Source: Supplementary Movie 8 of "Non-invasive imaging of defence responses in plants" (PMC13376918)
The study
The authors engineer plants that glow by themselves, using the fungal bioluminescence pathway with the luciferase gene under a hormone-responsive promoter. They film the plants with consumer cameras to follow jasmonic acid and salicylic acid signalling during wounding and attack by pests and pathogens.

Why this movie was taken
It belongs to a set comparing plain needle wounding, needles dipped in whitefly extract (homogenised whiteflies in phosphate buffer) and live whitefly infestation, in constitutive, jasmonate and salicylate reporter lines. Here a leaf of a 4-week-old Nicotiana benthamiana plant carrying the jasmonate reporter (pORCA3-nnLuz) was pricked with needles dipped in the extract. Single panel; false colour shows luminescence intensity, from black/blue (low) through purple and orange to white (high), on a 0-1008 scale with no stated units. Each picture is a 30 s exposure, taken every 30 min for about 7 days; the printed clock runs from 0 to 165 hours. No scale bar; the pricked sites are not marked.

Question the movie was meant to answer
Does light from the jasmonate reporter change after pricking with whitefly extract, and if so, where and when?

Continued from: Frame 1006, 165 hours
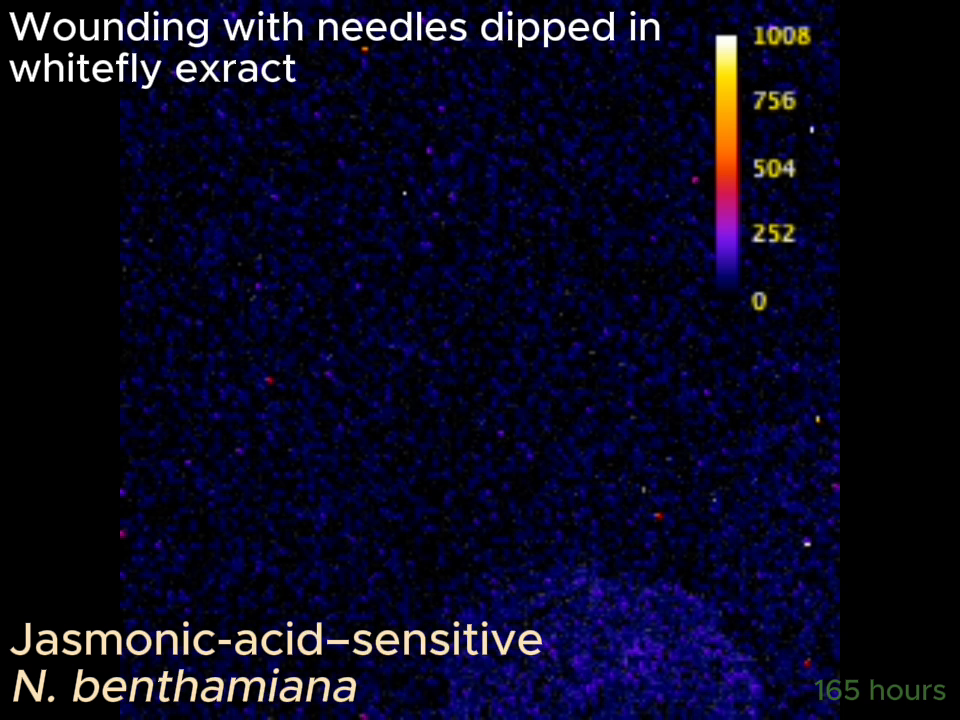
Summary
In this *N. benthamiana* plant, jasmonate signalling should free MYC-type factors to activate pORCA3 and make luciferase. Light also needs luciferin, made from caffeic acid, and oxygen. At clock 0 a broad leaf, probably the pricked one, glows weakly above its dark surroundings, while a younger leaf glows at about an eighth of the scale, more at its margin. The broad leaf's midrib lights within about 1 hour, levels off by 2-2.5, and its two patches brighten over the first day. A faint streak in the blade near the leaf base peaks at about 15-18 hours and mostly fades by 23-26. The midrib then persists without a real gap, halves between 65 and 75 hours and is lost by about 120; a posture change near 50 hours only interrupts it. A second young organ enters by 45 hours. All organs dim strongly between about 70 and 110 hours. By 165 hours the younger leaf is a faint haze and the second organ still glows weakly. The young organs also shift back and forth, probably through daily leaf movement plus growth.

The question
The movie answers partly. Light does rise, but weakly and early: in the midrib within 2 hours and its patches over a day, and in one small streak over 2-22 hours. No spreading halo or delayed wave follows. The plain-needle companion plant also lights its midrib in the first 1.5 hours and forms stronger local patches within hours, so nothing seen here is specific to extract; wounding or handling would suffice. Its leaf started several times brighter, so the weaker response here does not prove that extract suppresses jasmonate signalling. The later loss of light is shared by the plain-needle, whitefly and constitutive plants, so it is not an extract effect. Pricked sites and time are unmarked and this blade is dim, so a weak response could be missed. The comparison rests on one plant per movie.

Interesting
First, the midrib brightens while its blade does not. Vein cells may respond to wounding through jasmonate, which follows vascular connections in *Arabidopsis* (PMC6218591), or may hold more caffeic acid. I am sure of the rise, unsure of the cause. Unpricked reporter leaves, pricked constitutive leaves and nnLuz transcripts in veins and blade would separate these.

Second, young organs start brighter. An undisturbed plant of the same reporter line, filmed for weeks, likewise shows its newest leaves and margins brightest. In another autoluminescent *N. benthamiana* line young leaves seemed dimmer than old ones (PMC7164954), so richer luciferin supply is not a sufficient guess and promoter activity probably matters. Leaves of known age, with hormone and nnLuz measurements, would test it.

Third, the steep shared decline, constitutive plant included, points to luciferin, energy or imaging conditions. I am confident of the decline, unsure of the cause. Feeding caffeic acid or hispidin late in the recording would test supply; in a related line hispidin, but not caffeic acid, raised the light (PMC10923510).

Fourth, the younger leaf retreats near 6, 33 and 56 hours and again near 110, roughly daily. I am fairly sure of the movement; a link to the light is not shown. Filming with leaves fixed or free would test it.

